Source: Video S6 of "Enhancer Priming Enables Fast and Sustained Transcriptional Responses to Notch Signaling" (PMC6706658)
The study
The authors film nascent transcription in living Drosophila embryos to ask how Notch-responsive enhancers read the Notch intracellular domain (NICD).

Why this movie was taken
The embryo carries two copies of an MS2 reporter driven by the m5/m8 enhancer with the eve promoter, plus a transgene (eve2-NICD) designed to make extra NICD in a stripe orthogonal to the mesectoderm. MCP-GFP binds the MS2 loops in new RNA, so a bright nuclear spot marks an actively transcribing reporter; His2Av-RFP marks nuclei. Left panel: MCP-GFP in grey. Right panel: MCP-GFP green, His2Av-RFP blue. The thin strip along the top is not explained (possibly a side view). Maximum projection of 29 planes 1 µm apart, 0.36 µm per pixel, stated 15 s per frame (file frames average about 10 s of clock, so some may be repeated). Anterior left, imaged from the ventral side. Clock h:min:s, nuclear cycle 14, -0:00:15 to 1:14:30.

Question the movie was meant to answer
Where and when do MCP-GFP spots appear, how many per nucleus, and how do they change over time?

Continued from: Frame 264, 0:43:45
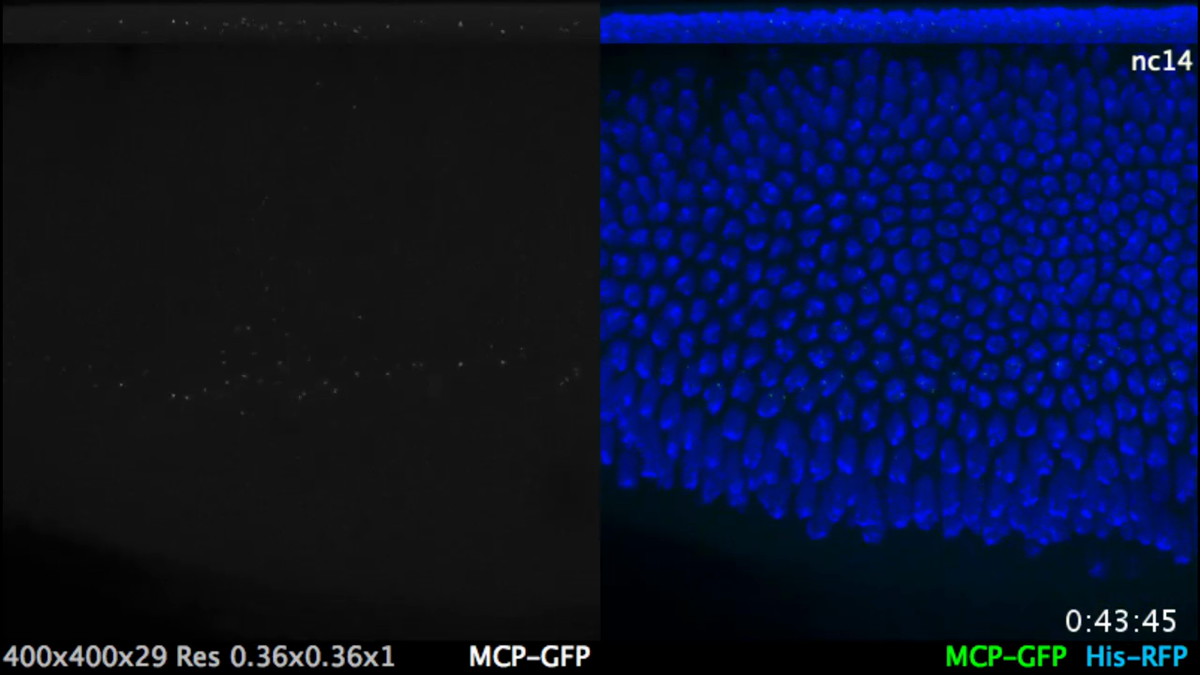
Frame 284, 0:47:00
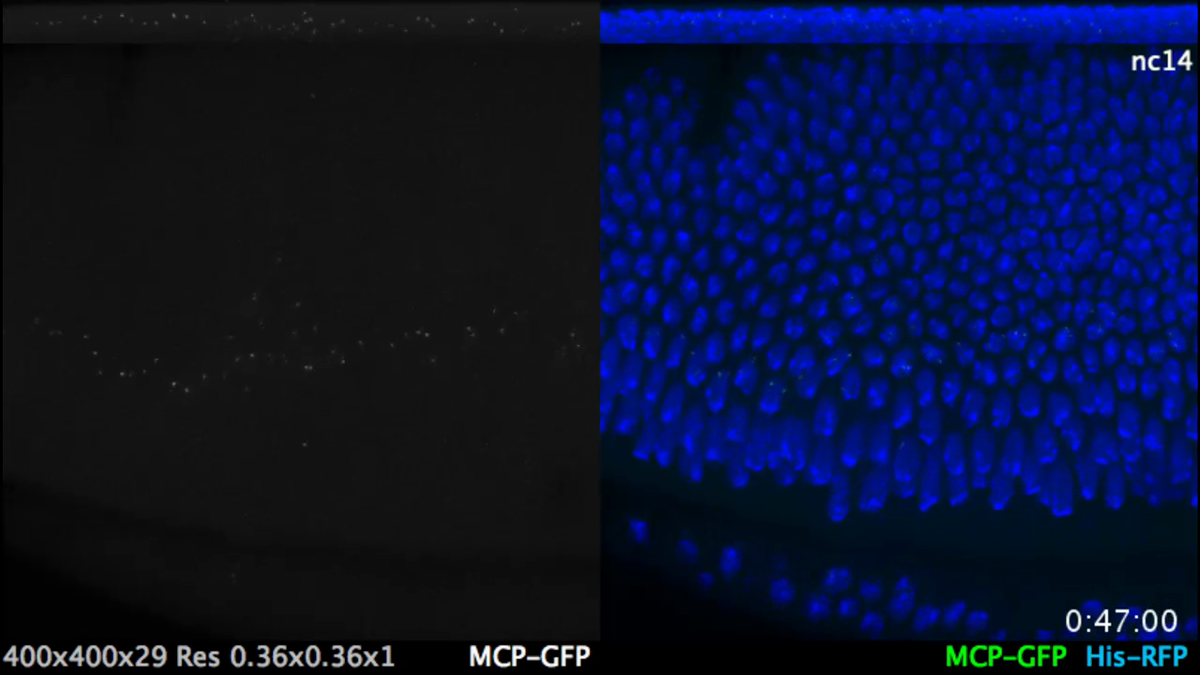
The m5/m8 reporter keeps the mesectodermal row active while gastrulation begins. MCP-GFP spots form a nearly continuous line, bowed dorsally in its posterior part, and flicker individually; some nuclei show close pairs, so both reporter copies can still fire together.

The dark strip beside the elongated mesoderm nuclei is probably the opening ventral furrow, and nuclei now appear beyond it, most likely the opposite side of the same embryo coming into view. Other embryos from this study open the same strip along the ventral midline at about this age. The row shifts up to about 6 µm dorsally and the dorsolateral tissue shifts with it, so the embryo is probably still rolling. A nucleus-free cleft deepens at the anterior dorsolateral flank, perhaps the start of the cephalic furrow.

The crosswise stripe remains short and patchy on the neuroectodermal side. A spot ventral to the row persists through the interval's last minute or so, in an elongated mesoderm nucleus level with the patch. Its alignment hints that eve2-NICD can occasionally overcome Snail there, but nearly all mesoderm nuclei stay silent.

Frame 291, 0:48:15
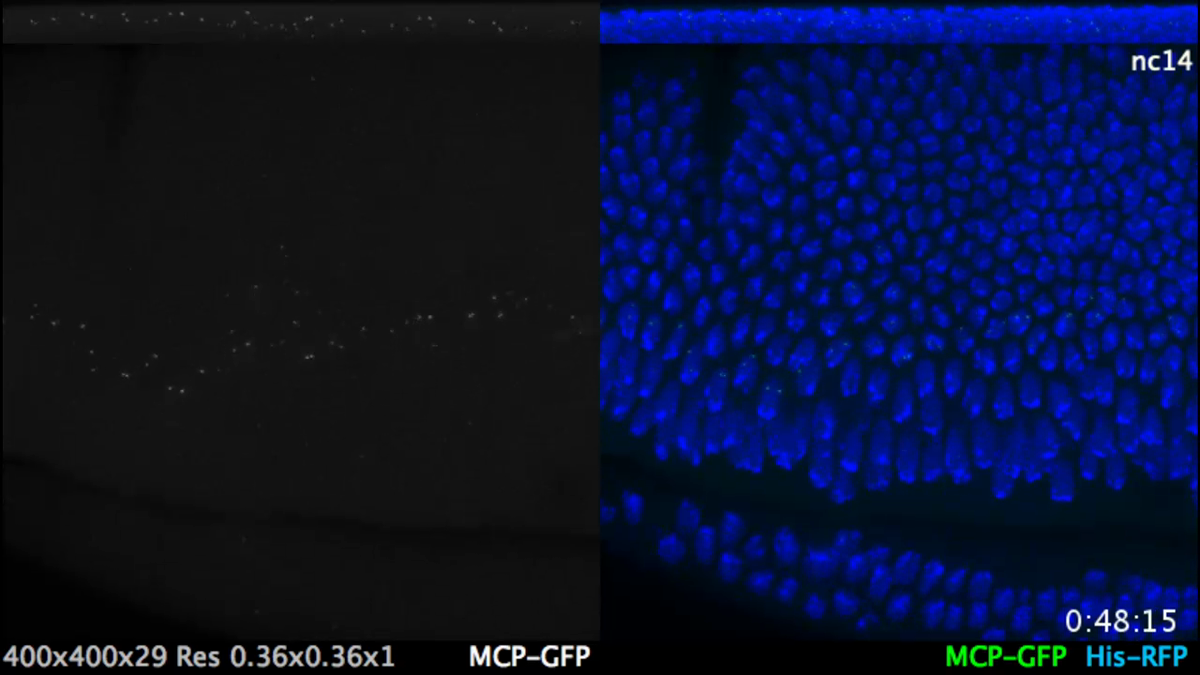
The m5/m8 reporter keeps the mesectodermal row firing while the ventral tissue is displaced and deformed. Most MCP-GFP spots persist, including pairs in posterior nuclei, so the shift carries active nuclei along rather than recruiting new ones. The patch and the few spots dorsolateral to it stay faint. The single spot in presumed mesoderm dims away by 48:15, so that allele fires only briefly, as expected where Snail limits the enhancer.

The posterior row moves about 3 µm and the dorsolateral flank about 4 µm dorsally, while the nuclei beyond the furrow move about 5 µm in the same direction, toward the midline. A purely symmetric closure would draw both sides inward, so rolling of the embryo still adds to the movement. Yet the row barely moves at its anterior bend, near the level of the cleft, so the tissue also deforms locally, probably as the cephalic furrow folds.

Beyond the gap, scattered nuclei become a band two to three deep and draw closer. They are probably the opposite flank, brought in by furrow closure and rolling.

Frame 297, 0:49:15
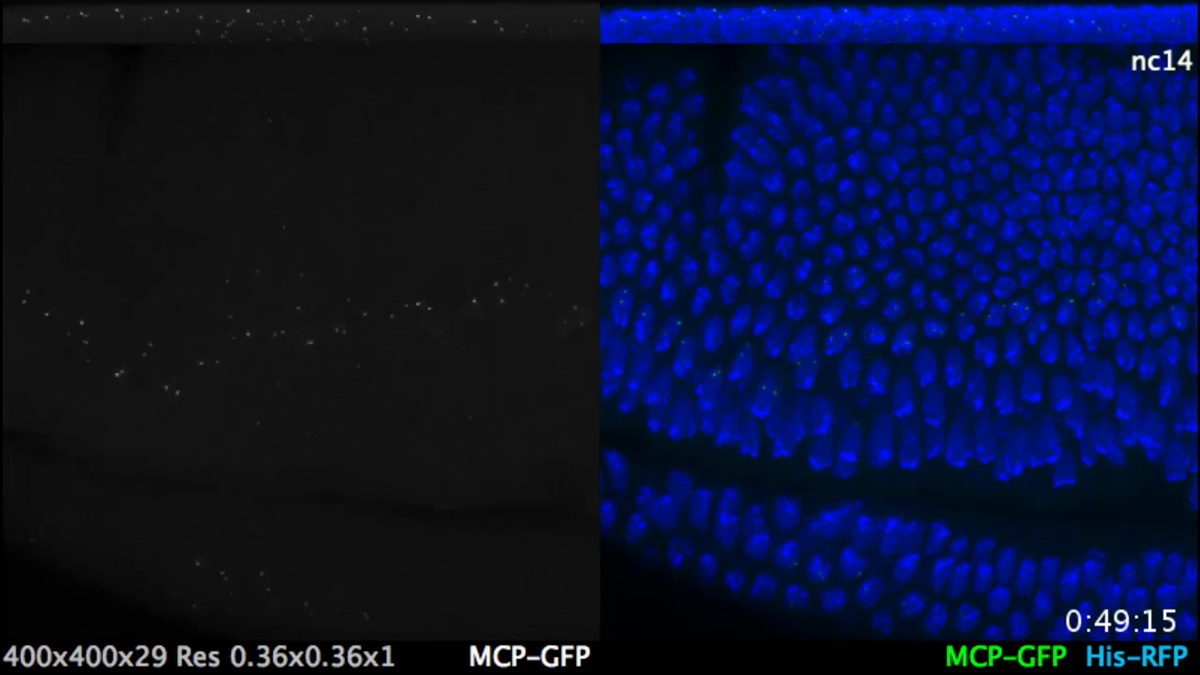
The m5/m8 reporter turns out to be active beyond the ventral gap too. A loose cluster of MCP-GFP spots becomes detectable there from about 48:45, several lying over His2Av-RFP nuclei. The band advances about 6–8 µm toward the midline and fresh nuclei enter at its outer edge, so the spots were probably carried into the imaged volume already active. They fit the opposite mesectodermal row of the same embryo, and the first cluster lies level with the anterior patch, as it would if the eve2-NICD stripe crosses both sides. A neighbouring embryo would not be expected to match that level, though it is not excluded.

The near mesectodermal row keeps firing, with paired spots near its bend. Its posterior part moves another 1–2 µm dorsally while the bend hardly moves, continuing the uneven deformation. The neuroectodermal spots beside the patch remain sparse. Weak spots are faintly detectable again among the elongated mesoderm nuclei, suggesting weak or intermittent transcription there.

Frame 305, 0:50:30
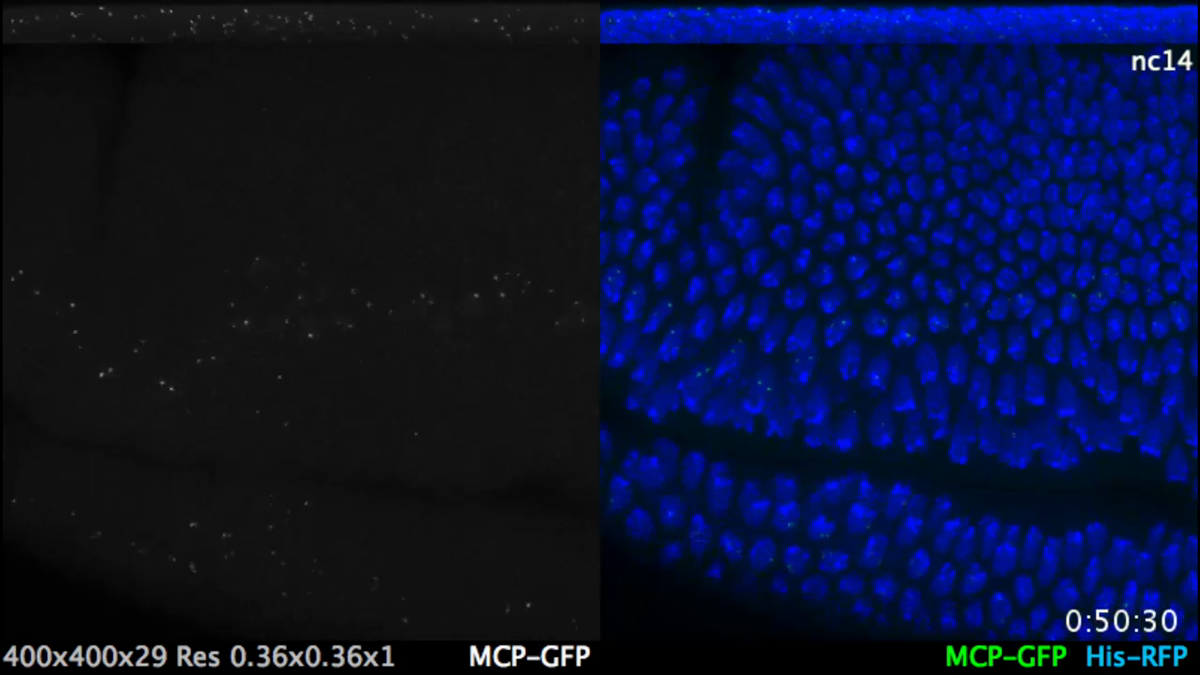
The m5/m8 reporter is firing in a few more nuclei outside the mesectodermal row, which strengthens the case for an eve2-NICD stripe. On the neuroectodermal side of the patch, several MCP-GFP spots become clearer by 49:45 and remain at 50:30. On the ventral side, two or three weak spots lie in elongated mesoderm nuclei at about the same level, so a sparse line now crosses the row. The mesodermal part is far weaker, as expected if Snail blocks most of the response to added NICD. The row itself keeps firing, with paired spots at its bend.

The anterior cleft lengthens from the flank toward the ventral midline, level with the bend, where nuclei tilt and fan out. This favours cephalic furrow formation, though bulk movement continues.

The opposite side advances another 6–8 µm toward the gap, and its detected spots rise about threefold, some spread head to tail. They probably form the opposite mesectodermal row, but entry into view cannot be separated from new activation.

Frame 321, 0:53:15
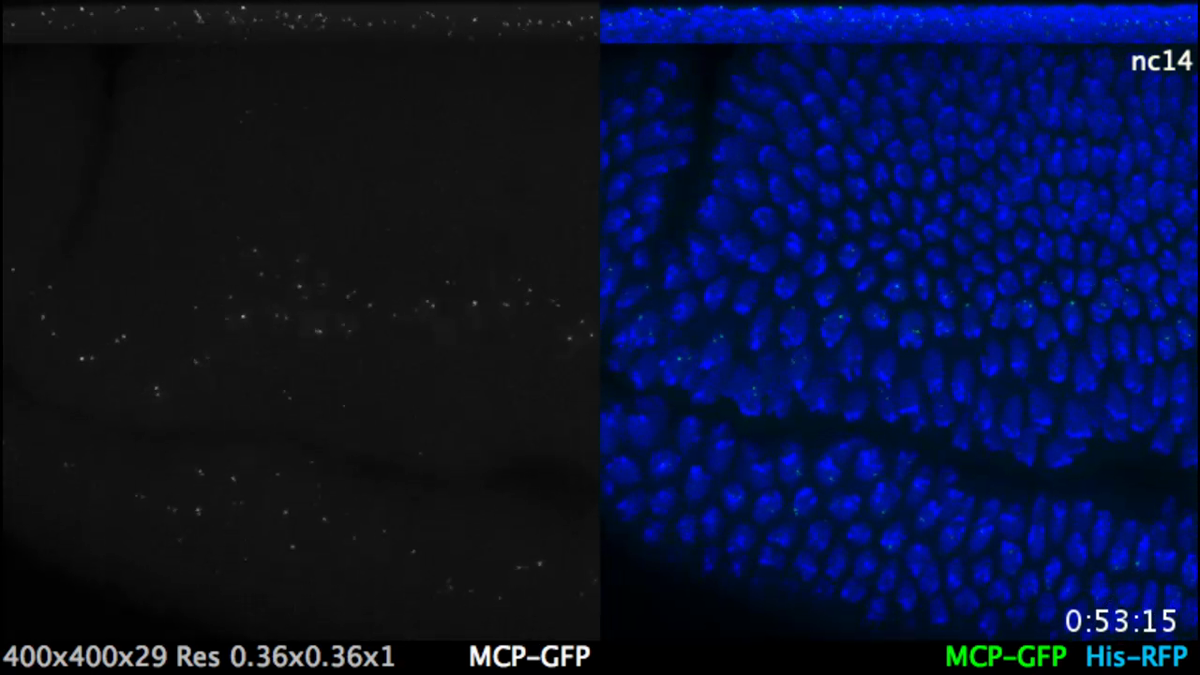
The ventral furrow is closing, and the m5/m8 reporter is active on both sides of it. The opposite side advances another 10–12 µm, carrying its MCP-GFP spots, while the facing margin moves much less, so the gap narrows.

The opposite spots now extend head to tail along the whole gap as a second row, and they thicken into a cluster at the same level as the patch on the near side. Two facing mesectodermal rows with a shared cross-band are what one embryo with an eve2-NICD stripe should show, and embryos from this study filmed with both rows in view bring them together across the same gap. A neighbouring embryo is now unlikely. The silent, elongated nuclei bordering the gap are the Snail-expressing mesoderm, and the extra spots on the outer side of each row lie in neuroectoderm, where Snail would not block a response to added NICD.

The cleft lengthens and bends toward the row, and anterior active nuclei shift 5–7 µm headward, consistent with cephalic furrow folding. The patch lies just behind it, about where eve stripe 2 is expected, but the crosswise stripe remains sparse beyond the neuroectoderm next to each row.

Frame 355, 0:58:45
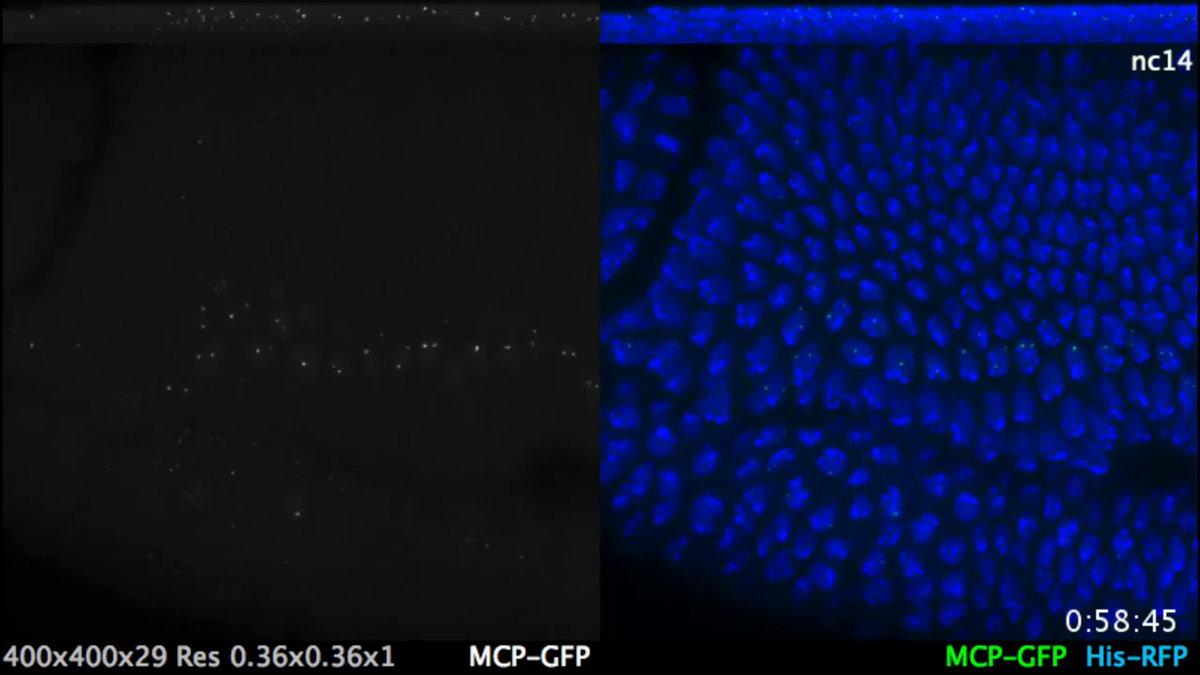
The ventral furrow closes, bringing its two sides together. The mesectodermal row, with its active m5/m8 reporter, moves about 10 µm toward the gap, reversing its earlier drift, while spots on the opposite side come about 8 µm to meet it. The gap narrows to a seam anteriorly and stays open as a pit posteriorly. The facing margin moves much less than the row, so the belt of silent nuclei between them thins, probably as mesoderm goes inside. Lateral ectoderm is known to move ventrally as a coherent sheet once the furrow internalises [PMC4846315], and this convergence makes rolling alone insufficient.

The row straightens into an even, one-nucleus-wide line, with about a third of active nuclei showing two spots. The patch sharpens into a short column just behind the cephalic furrow, with weaker spots in line beyond it and across the seam, as expected for an eve2-NICD stripe. Ahead of it, most MCP-GFP spots fade, through shutdown or folding out of the imaged depth.

On the opposite side, detected spots fall by about half. There His2Av-RFP has begun condensing into ragged clumps in several nuclei by 0:58:45, so mitosis 14 is starting and probably explains part of that loss.

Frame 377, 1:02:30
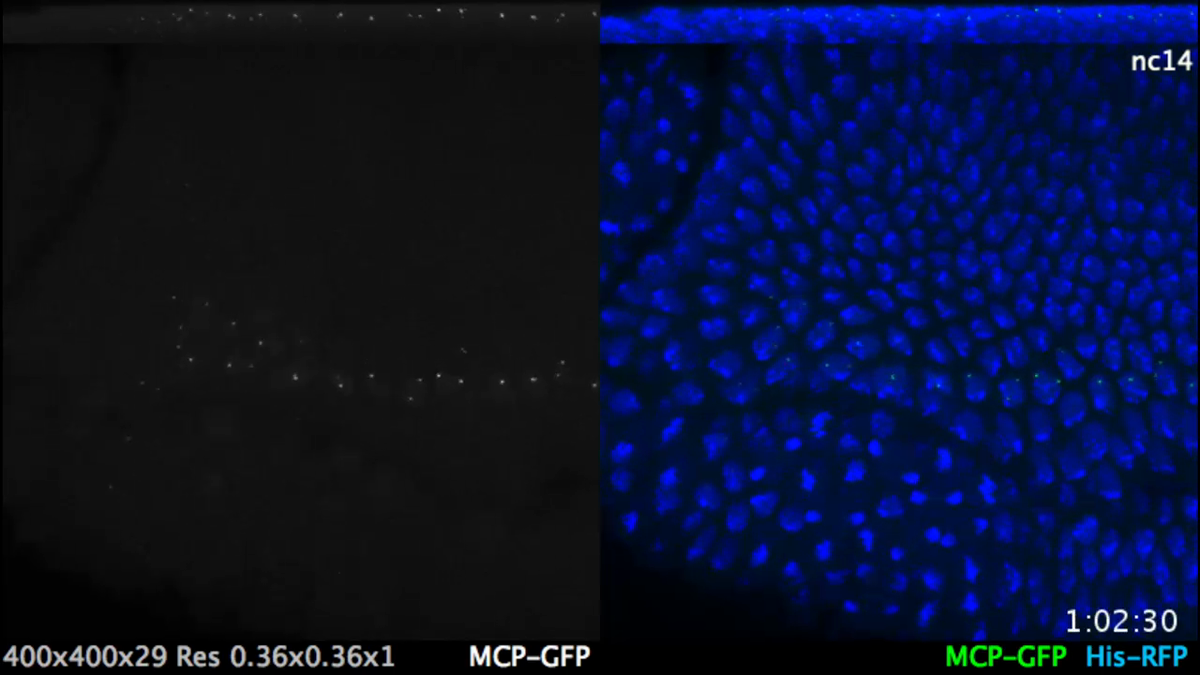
Cells on the opposite side of the seam go through mitosis 14, and their m5/m8 reporters fall silent. The clumped His2Av-RFP there becomes bars, likely metaphase plates, by about 1:00–1:01, and small paired bodies, as in separating chromatids, by 1:02:30. MCP-GFP spots are almost gone by 1:00:45. Mitotic chromatin does not support transcription, so shutdown at division probably explains most of the loss in that anterior group. It does not explain all: opposite nuclei farther posterior lose their spots by 1:00 with no visible condensation, so they may have lost Notch input or sunk out of depth. From other work, local String/Cdc25 expression triggers such mitotic domains; some head nuclei ahead of the cephalic furrow condense too.

The near side stays in interphase, and its one-nucleus-wide row keeps firing, shifting about 7 µm toward the seam as the posterior pit closes. Its anterior nuclei slide about 5 µm headward and its posterior ones about 6 µm tailward, lengthening the row by roughly an eighth, probably early germband extension. The short column behind the furrow persists, but its continuation across the seam is nearly lost.

Mitotic domains are normally mirror-symmetric. In two other embryos from this study one side also leads, by about three minutes, so a one-sided start does not require a second embryo, although the lag here is longer.

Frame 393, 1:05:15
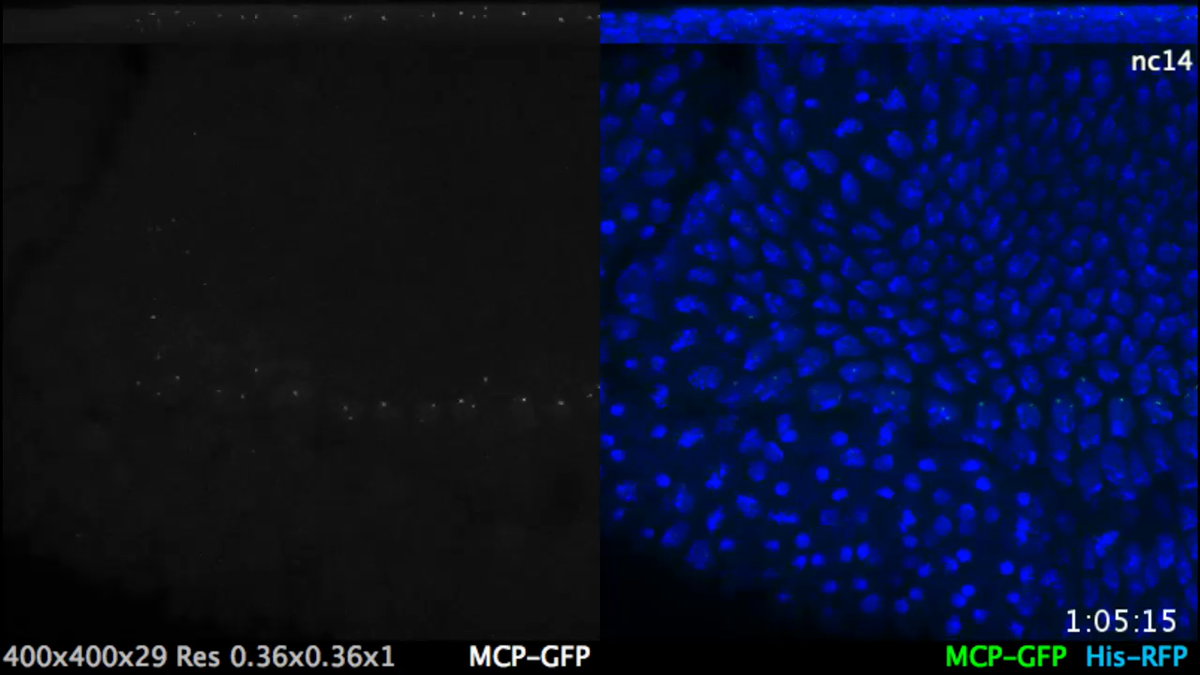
Cells beyond the seam are completing mitosis 14, with their m5/m8 reporters still silent. The last His2Av-RFP plates and bars give way to smaller, rounder and more numerous bodies, some in pairs, as expected when sister chromatids separate and daughter nuclei form. Their asynchrony suggests that each cell enters division on its own schedule. MCP-GFP spots have not returned there, so transcription has not visibly restarted.

On the near side, interphase nuclei keep the mesectodermal row firing, some with two spots, while it moves about 6 µm further toward the seam. The row stretches again by roughly a tenth as its posterior nuclei slide tailward. Far dorsolaterally, just behind the cephalic furrow, the first near-side nuclei condense from about 1:03:45, so mitosis 14 is starting there too.

The anterior patch dims, but more weak spots appear dorsolateral to it from about 1:04:15. By 1:05:15 they form a sparse, crooked line tens of micrometres long just behind the cephalic furrow, in presumed neuroectoderm. The line lies where earlier stripe spots came and went, so the eve2-NICD response persists there at a low level. Its faint, scattered activity suggests that NICD without enough Dorsal or Twist drives the enhancer only weakly.

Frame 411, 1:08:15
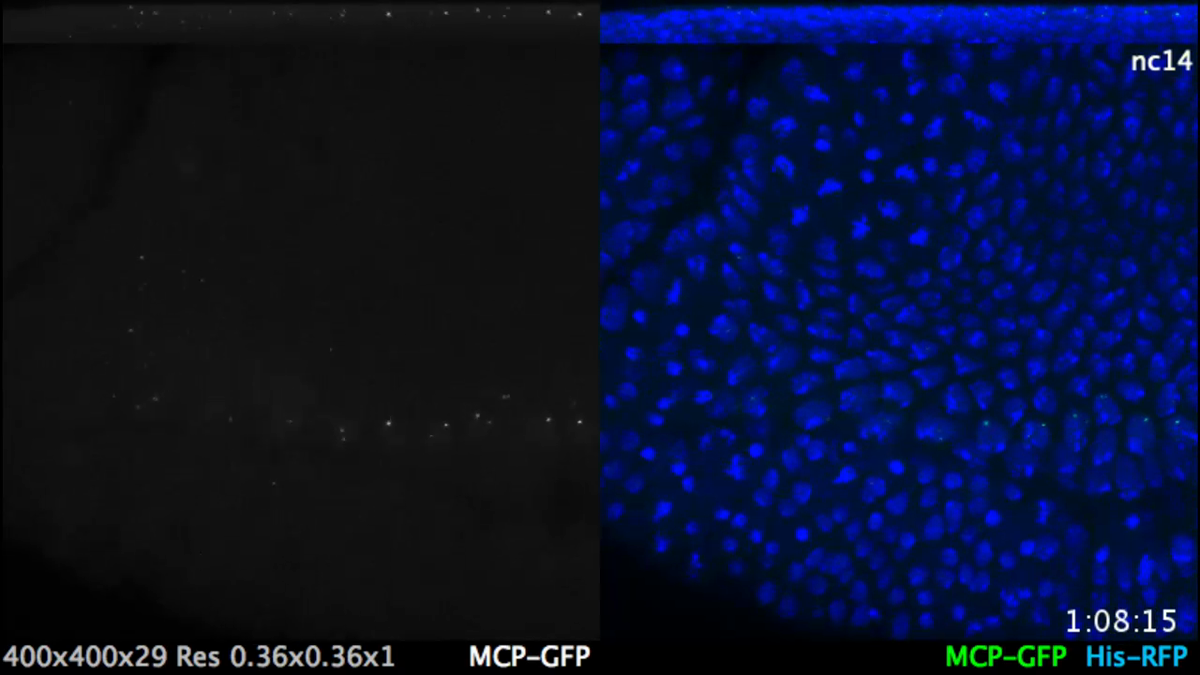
Cells on the near flank, dorsolateral to the row and behind the cephalic furrow, now go through mitosis 14 in numbers. His2Av-RFP bars and irregular plates, few at 1:05:15, spread through this group by 1:06–1:08, and some have already split into small round bodies, while posterior neighbours stay in interphase, as expected for a separate mitotic domain. Some cells between the patch and the furrow also condense. Division is therefore two-sided but not synchronous, the near flank starting about five minutes after the opposite side.

The mesectodermal row keeps its m5/m8 reporters firing, its large interphase nuclei moving about 4 µm toward the seam. Posterior active nuclei slide tailward and the anterior ones slightly headward, lengthening the row by roughly a tenth, so the probable germband extension continues.

The crosswise line survives as a few weak MCP-GFP spots. Its outermost spot is last seen around 1:07:45–1:08:15, as its own nucleus condenses, so mitosis may be cutting short an already marginal eve2-NICD response. Beyond the seam, daughter-like nuclei remain almost silent; one spot, present by 1:07:45, could be a first restart.

